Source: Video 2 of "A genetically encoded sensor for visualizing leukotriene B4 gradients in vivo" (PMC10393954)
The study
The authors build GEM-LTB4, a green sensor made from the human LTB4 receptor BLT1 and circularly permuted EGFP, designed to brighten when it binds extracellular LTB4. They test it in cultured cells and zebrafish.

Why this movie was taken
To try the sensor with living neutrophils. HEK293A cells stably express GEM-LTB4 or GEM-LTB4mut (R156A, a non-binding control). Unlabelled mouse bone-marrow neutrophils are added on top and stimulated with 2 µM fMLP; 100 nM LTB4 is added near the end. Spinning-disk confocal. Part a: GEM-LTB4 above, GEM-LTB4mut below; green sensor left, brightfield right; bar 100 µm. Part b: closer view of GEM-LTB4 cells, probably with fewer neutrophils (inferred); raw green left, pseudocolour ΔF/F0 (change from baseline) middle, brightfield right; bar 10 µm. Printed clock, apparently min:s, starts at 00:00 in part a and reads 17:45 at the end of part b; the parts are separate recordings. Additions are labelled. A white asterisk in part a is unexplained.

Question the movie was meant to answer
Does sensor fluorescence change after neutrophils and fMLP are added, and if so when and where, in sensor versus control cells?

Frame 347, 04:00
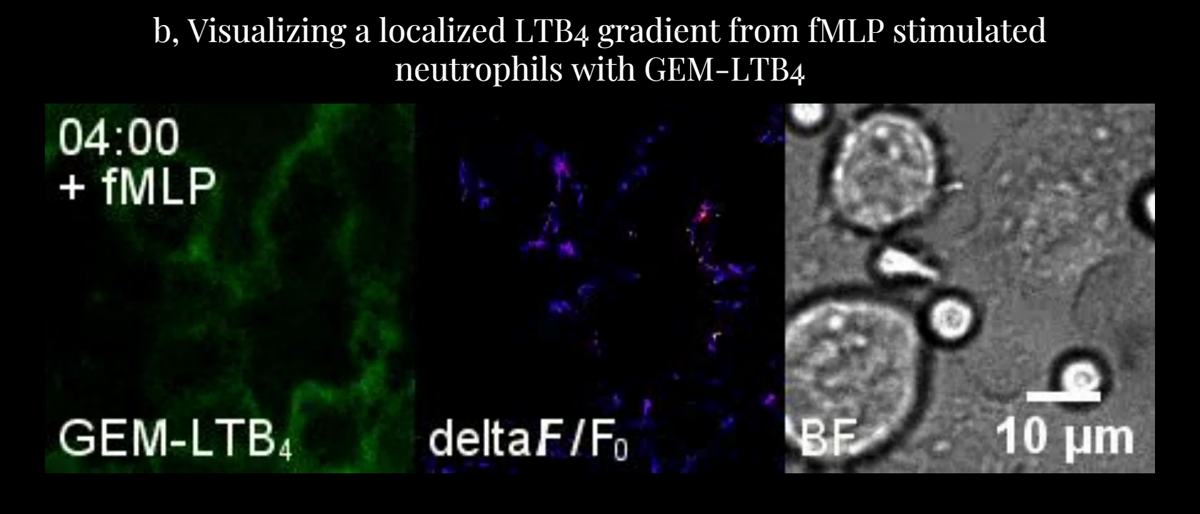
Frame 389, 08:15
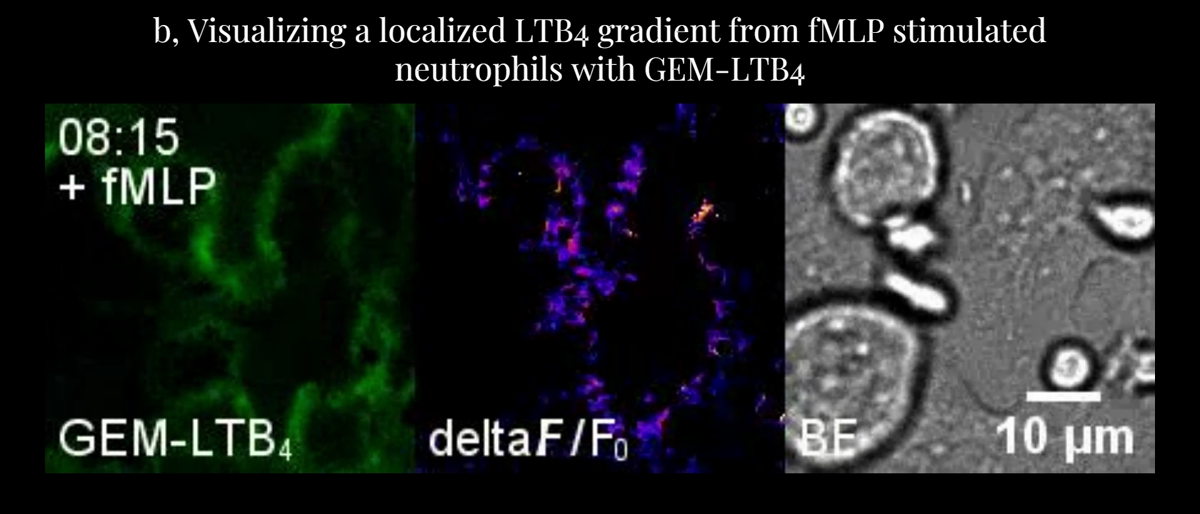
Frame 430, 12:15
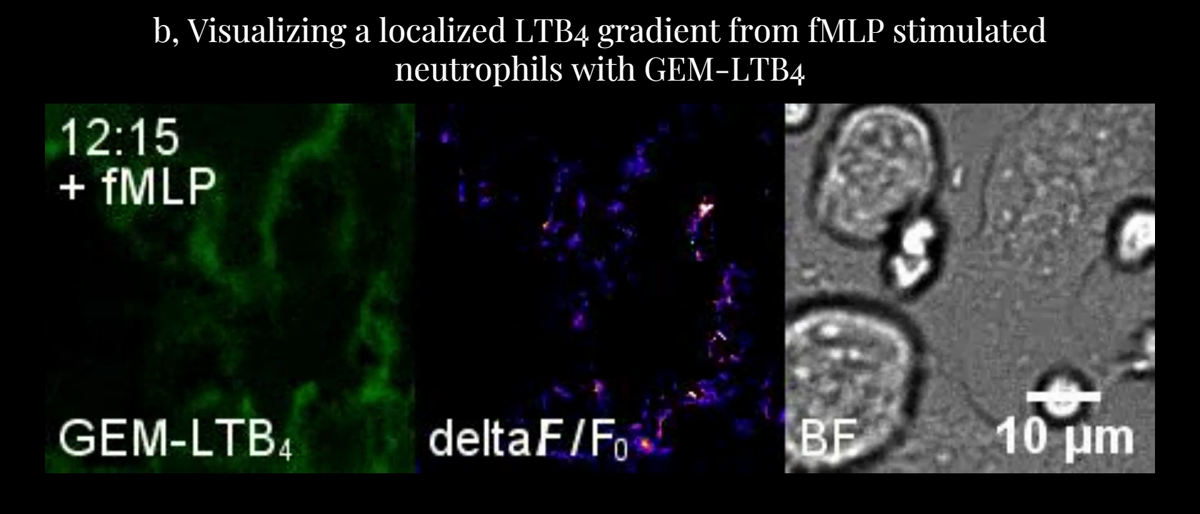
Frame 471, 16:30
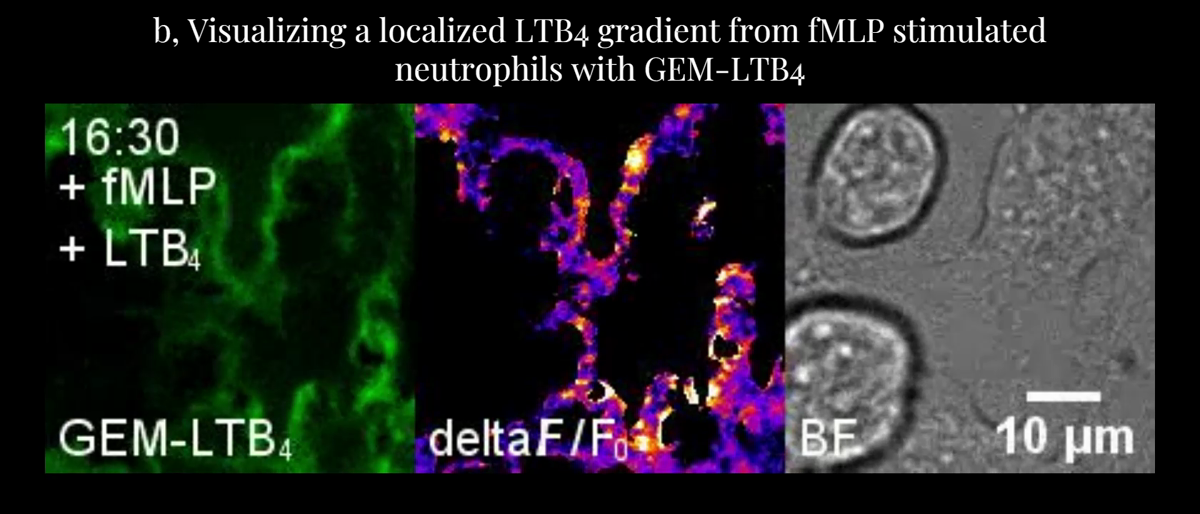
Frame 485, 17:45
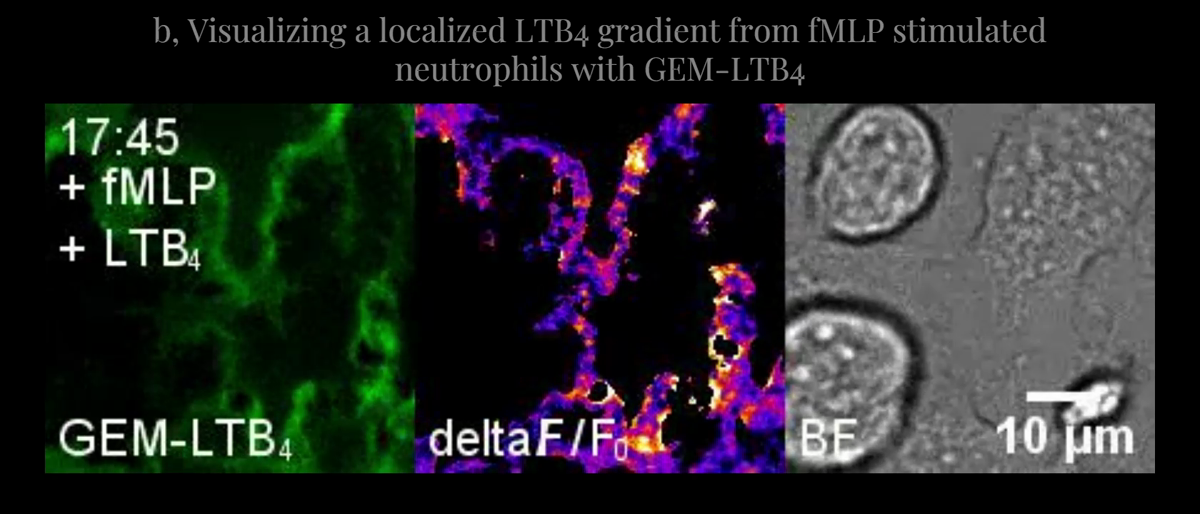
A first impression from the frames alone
LTB4 signal is a single pulse lasting minutes that ends while the neutrophils stay motile. Frames: ΔF/F0 beside the pair appears at 05:00, peaks near 06:00-06:45, declines through 08:15-10:30 and is sparse by 12:15, while the two cells stay in place and keep changing shape to 14:30. The same membranes respond again to added LTB4, so working sensor remained. Established from the notes: in a companion recording an antagonist clears most of the signal within about a minute, so slow unbinding should not set the decay. Inference: synthesis or release may self-terminate (substrate depletion, 5-lipoxygenase inactivation, receptor desensitisation) or local breakdown may rise, uncoupled from motility. Border movement and focus remain possible contributors.

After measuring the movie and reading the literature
A neutrophil's LTB4 signal fades within minutes
Around the one pair of stimulated neutrophils filmed up close, the signal for the attractant LTB4 rises within about a minute, holds for about two and fades over the next several while the cells keep moving; the paper's Fig. 2f already plots this pulse, and why it fades is untested.

Neutrophils make LTB4 to recruit other neutrophils. The first reader saw the sensor signal around a pair of fMLP-stimulated neutrophils come and go while the cells kept moving. This is one event, and the tests that would explain it (low-density mutant or inhibitor controls, a reference dye, restimulation) are not in the movies.

The observation holds. In the raw green channel, membranes within 10 µm of the pair start brightening at 05:00, pass half-maximum by 05:30, stay 71-79% above baseline from about 06:00 to 08:00, then fall to 34% at 10:00 and 7% at 14:15, against baseline noise of 2%. Membrane more than 25 µm away rises 14%. Added LTB4 then lifts the near signal to three times baseline, so the sensor was working. Bleaching, focus and border movement are poor explanations: the distant field and brightfield sharpness are flat, borders shift mainly after the fade has begun, and a region re-centred on the moving cells also fades. Against a simple point source, the 10-15 µm ring peaks later and ends about 30% up.

The sensor does not set the decay. Antagonists or washing clear most of its signal in a minute or so. Had LTB4 vanished abruptly at 07:15, at most 5% should remain at 10:00; 34% did. LTB4 near the cells therefore waned over minutes. Because a small lipid leaves a 20 µm neighbourhood in seconds (established physics, not measured here), the simplest inference is a falling release rate. A moving source or faster breakdown is less likely but open. What would end release is untested.

'Uncoupled from motility' is only half right. The upper cell was changing shape before the signal, and both keep moving after it. But the lower cell was round until 04:30, began to polarise at 05:00 with the onset, and was most elongated at 7-8.25 min. Which cell released LTB4 is unknown.

In the dense part the response is sustained: 0 of 92 responding tiles fade by half, and the mutant does not brighten, as in Fig. 2c. Staggered bursts with slow clearance would give this, but so would sustained release.

The paper already plots the pulse. Fig. 2f is this recording, with rise, peak and decay by distance, and reports similar results in three experiments. I found no comment on the fade in the text, legends or review-file passages read. Bulk studies show that fMLP-driven LTB4 synthesis depends on calcium and that human neutrophils oxidise LTB4; I found no other single-cell time course. The finding is real but already displayed, and its mechanism is untested.

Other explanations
1. The source moves away or lifts off the sensor membrane, about 15%. For: the pair climbs toward the rounded HEK cell, and the late outer ring fits a moving source. Against: a region re-centred on the pair still fades; displacement is only about 5-8 µm. Height was not measured.
2. Local breakdown or uptake of LTB4 rises (omega-oxidation), about 10%. For: human neutrophils make omega-OH-LTB4 in 10-min assays. Against: diffusion alone clears a point source in open medium; signal from prestimulated neutrophils persists about 25 min (Supplementary Fig. 5d), though continued release could offset loss. 20-OH-LTB4 still activates the sensor, so first-step oxidation would be partly hidden.
3. Focus, border movement or bleaching, about 5%. Against: flat far field and brightfield sharpness, movement mostly after the fade began. For: no reference dye, and late border shift is real.
4. Intracellular pH change in the HEK cells, about 3%. For: the sensor is pH sensitive (Supplementary Fig. 3). Against: the mutant does not brighten under dense neutrophils; no low-density mutant movie.
5. Slow unbinding of the sensor sets the decay, about 2%: its measured kinetics are too fast.

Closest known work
PMC10393954 (source, opened) is the nearest: same event, pulse plotted in Fig. 2f. Left as new: only the comment that the fade is slower than the sensor's own unbinding and outlasted by motility, in n = 1.
PMC8764451 (opened passages): human neutrophils, fMLP after bacteria, 10-min bulk assays with conversion of LTB4 to omega-OH-LTB4; no single-cell time course.
PMC11201259 (opened passages): fMLP gives an early calcium transient then sustained elevation, and 5-LOX product depends on calcium; bulk, gives a candidate for a brief burst.
PMC8262914 (opened passages): fMLP releases exosomes carrying LTB4 and its enzymes; live 5-LO puncta, no extracellular LTB4 time course in what I read.
PMC7372224 and PMC12922757: abstracts only (swarm calcium and LTB4; cPLA2 on exosomes).
From memory, not verified: bulk fMLP-stimulated LTB4 output is brief and 5-LOX self-inactivates. Searches did not return an open paper measuring it.

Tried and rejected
- Membrane-mask ring traces from the time-averaged image: same pulse overall, but the 10-15 µm ring peaks later and stays about 30% up at the end; thresholds and border shift affect single rings, so percentile and unmasked means are the main numbers.
- Free-offset exponential fits gave a negative offset; the zero-offset fit is quoted.
- First lag correction was corrupted by the LTB4 addition at the edge and was redone on earlier frames.
- Looking for faded pulses among 92 responding part a tiles: none. This does not support brief bursts; it is also insensitive, because neighbours overlap and the mutant is the bleaching reference. The last points of that trace are the movie's fade-out.
- Brightfield registration picked up cell movement as well as drift, so it is not a drift estimate.
- Movies 4 and 5 were viewed on contact sheets only; fish responses last tens of minutes to hours and cannot resolve one cell.
- Not done: local traces around the other neutrophils in the part b field, and automatic assignment of the source cell.

